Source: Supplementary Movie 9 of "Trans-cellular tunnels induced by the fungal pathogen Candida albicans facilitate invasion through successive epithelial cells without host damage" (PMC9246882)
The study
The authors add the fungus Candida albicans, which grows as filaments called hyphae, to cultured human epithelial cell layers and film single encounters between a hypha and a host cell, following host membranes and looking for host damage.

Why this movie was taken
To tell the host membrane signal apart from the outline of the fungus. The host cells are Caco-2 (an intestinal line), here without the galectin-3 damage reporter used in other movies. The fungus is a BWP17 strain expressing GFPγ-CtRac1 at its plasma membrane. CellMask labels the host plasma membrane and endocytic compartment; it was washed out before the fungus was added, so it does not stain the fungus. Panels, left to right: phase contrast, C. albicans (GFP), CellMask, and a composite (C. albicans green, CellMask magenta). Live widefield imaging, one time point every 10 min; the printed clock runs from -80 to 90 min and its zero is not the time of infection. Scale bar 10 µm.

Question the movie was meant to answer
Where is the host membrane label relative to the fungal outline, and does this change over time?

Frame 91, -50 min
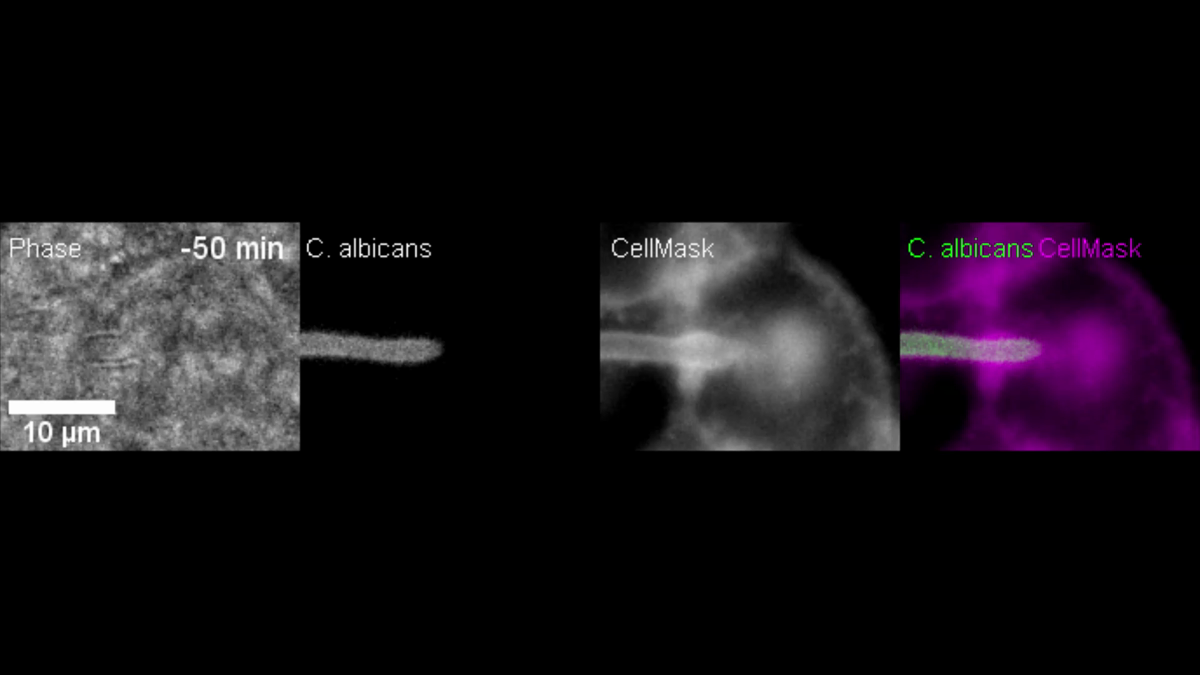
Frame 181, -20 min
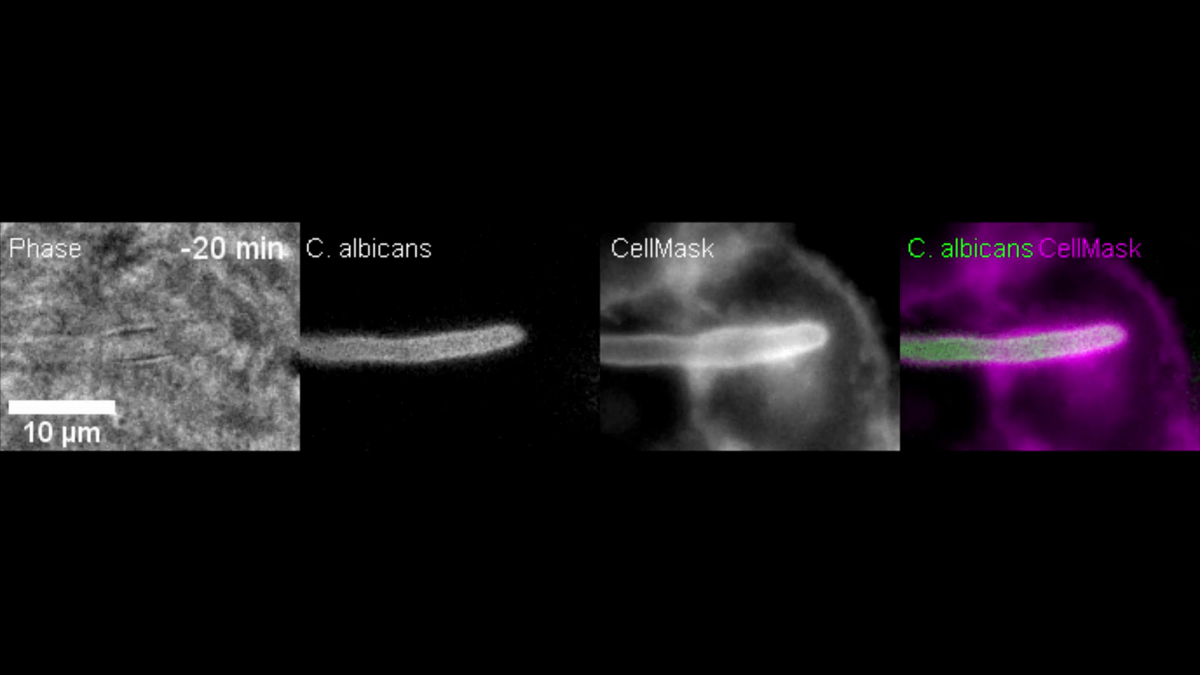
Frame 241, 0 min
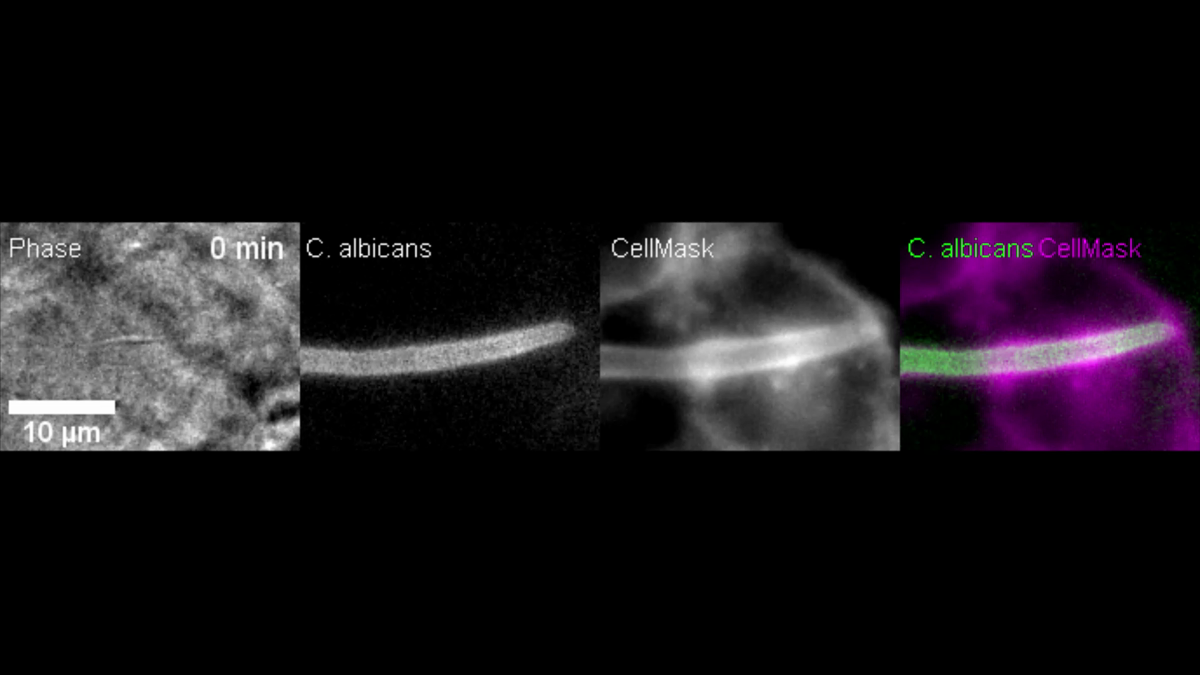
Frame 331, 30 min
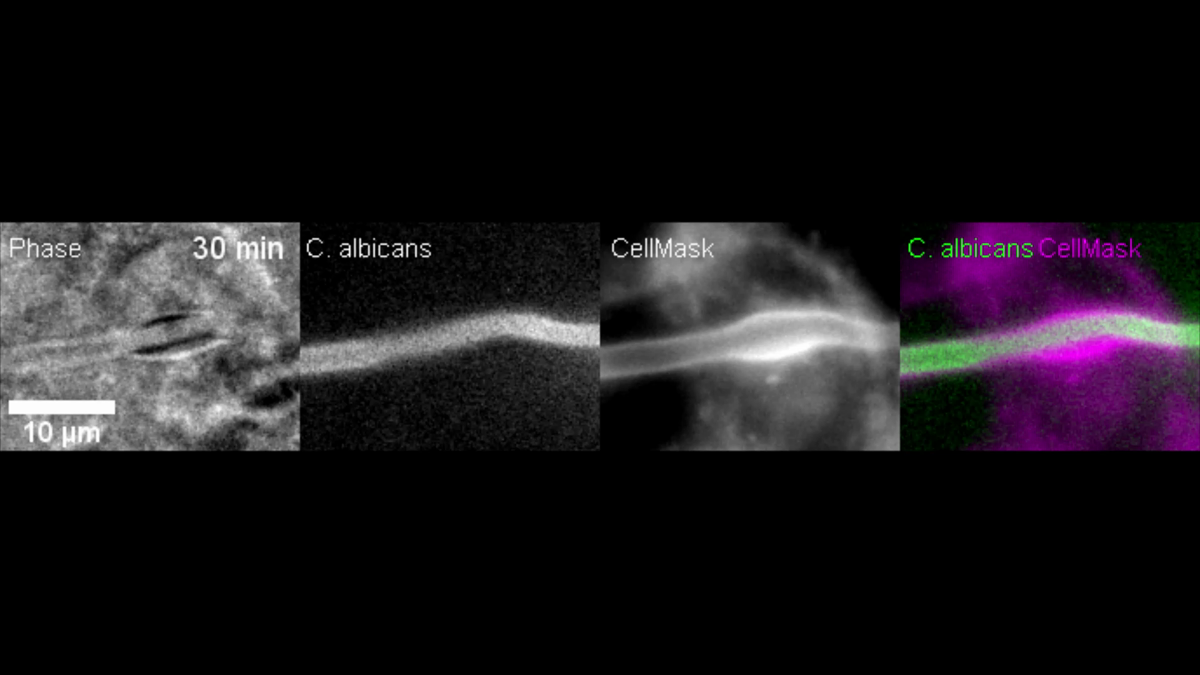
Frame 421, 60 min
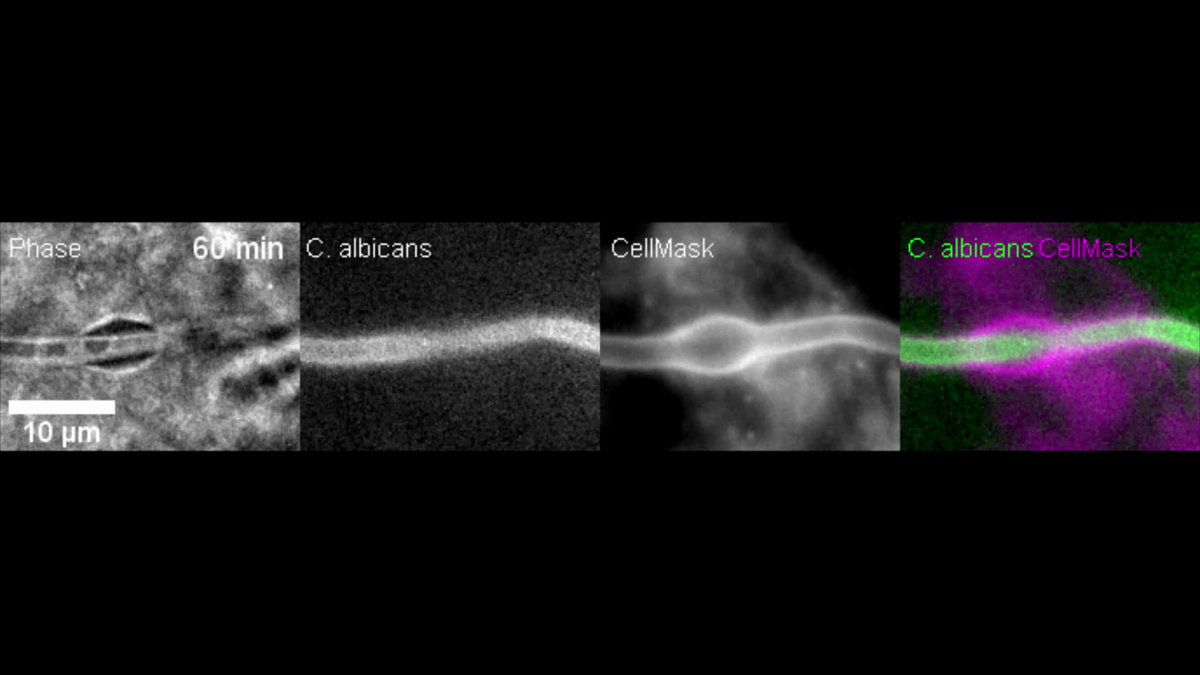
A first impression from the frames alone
Host membrane still encloses the hypha long after it has crossed the cell, consistent with a persistent transcellular tunnel. Frames: CellMask closes around the tip at -20 min and still lines both flanks at 90 min, at least 80 min after the tip left the field. It also flanks the filament past the far margin, which flares onto it. Inference: the cell appears to be traversed within a continuous membrane tube rather than punctured, and the tube may extend out of the cell or into a neighbour. Widefield blur, absence of a damage reporter and possible dye transfer leave small breaches and membrane ownership open.

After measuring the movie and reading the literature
Host membrane sleeve persists around the crossing hypha
In the one fungal filament filmed here, a sleeve of host membrane still lines its path about 80 minutes after the tip has left the view, as the source paper, whose main result this is, already reports.

Two tests that would settle puncture against tube for this hypha, a breach reporter and electron microscopy at its exit, are absent from this movie. What follows separates what is seen in one hypha from what is borrowed from others.

Seen. The filament enters already coated with CellMask, crosses the cell and leaves the field by 10 min. At all 12 time points from -20 to 90 min, host label exceeds the surroundings on both sides along the whole visible path, with no gap; lines shifted off the filament score 0.00-0.19. Label therefore persists about 80 min after the tip has gone. Where the sleeve swells, its walls lie 3.6-4.3 µm apart around a GFP filament 2.6-3.1 µm wide, so it is not the fungal outline.

Against. Two separate walls are resolved in 0.28 to 0.95 of columns. They are mostly lost at 20 and 40 min, when the image is blurred, but also reduced at 0 min and falling from 0.95 to 0.57 between 60 and 90 min, which blur explains only partly. Some 4 µm of filament beyond the margin is visible; label is there, but at 90 min one wall is not brighter than the centre, and dye on the fungal surface is not excluded there. As the hypha arrives coated, its sleeve does not first form at -20 min.

Inferred. A continuous tunnel is the best reading for early Caco-2 invasion. The paper reports continuous label in all Caco-2 events and galectin-3 recruitment in 0 of 153, and envelopment in all EM events examined, except at glycogen contacts. My galectin-3 measure does not rise in Movie 7 and jumps about eightfold at the breach in Movie 3. Among other live movies the sleeve is clear in 1 of 3, weak in one and unresolved in one; even Movie 7 shows mostly single peaks in its first cell. Movie 8 draws that event as a closed tube, and Movie 12 shows another in EM. A ring alone does not prove integrity: a ring-labelled HeLa hypha still breaches at its exit.

Known. The paper's title states the result, Figure 3D is this movie, Figures 4-6 give the EM and model, and Supplementary Figure 7 shows label beyond a HeLa cell. Nothing is left as new. Who owns the membrane past the margin stays open; the authors say they did not test it directly, and this movie cannot. The finding is real, correctly and cautiously read, and already published.

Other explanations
1. Dye transfer to the fungus, or bleed-through (about 0.03). Against: at the pocket the label lies up to about 0.7 µm per side outside the GFP; dye was washed out before the fungus was added. For: the hypha arrives labelled and the walls are poorly resolved past the margin, so on that last 4 µm dye on the fungal surface is not excluded by this movie. The paper explains the arrival label by a previously invaded cell.
2. Sleeve with small breaches (about 0.15, compatible with a sleeve). For: ring-labelled HeLa hypha with an exit breach; membrane ruptures and Galectin-3 at invasion sites in another study; openings at glycogen stores in the paper's EM. Against: 0 of 153 Caco-2 events recruited Gal-3.
3. Hypha above or below the cell under blur (about 0.02). Against: closed ring around GFP in the cross-section of this event (Fig. 3D).
4. Membrane past the margin drawn from this cell, or supplied by a next cell: undecided here. The paper prefers layers carried on from each cell, and says it did not test this directly.

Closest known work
Nearest: PMC9246882 (opened), the source paper: same movie, same claim, with the Gal-3 and EM tests the first reader asked for. Left as new: nothing, apart from the simple persistence time for this hypha; the proposed mosaic-colour test of ownership is not in the passages I read. PMC8755444 (opened in part): continuous plasma membrane around short pockets in oral cells, tears and repair later; one cell, not serial. PMC5989070 (opened in part): transcellular passage mainly linked to necrosis; lists a route 'without damage'; no membrane sleeve in the passages read. PMC8803057 (opened in part): ruptures and Galectin-3 at invasion sites, the opposite outcome under other conditions. PMC7468521 (search opening only): Aspergillus hyphae leaving lung epithelium without lysis.

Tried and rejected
Checked: saturation, repeated frames, lines shifted off the hypha as a null, bleed-through (rejected at the pocket; not excluded past the margin). Focus explains 20 and 40 min fairly well, but 0 min and the decline to 90 min only partly. GFP background rises from 0 to 48 on display, possibly rescaling, so intensities were not compared across time. Movie 7 line profiles: two walls at most positions in cell 2 but a single peak at most positions in cell 1, where the walls are not resolved. The Gal-3 spot measure in Movie 5 rises late (51-92 up to frame 590, then 88-155), in a movie the authors class as no recruitment; it contains pre-existing puncta, so I do not use it either way. Movie 3 shows no resolved sleeve inside the cell by eye.

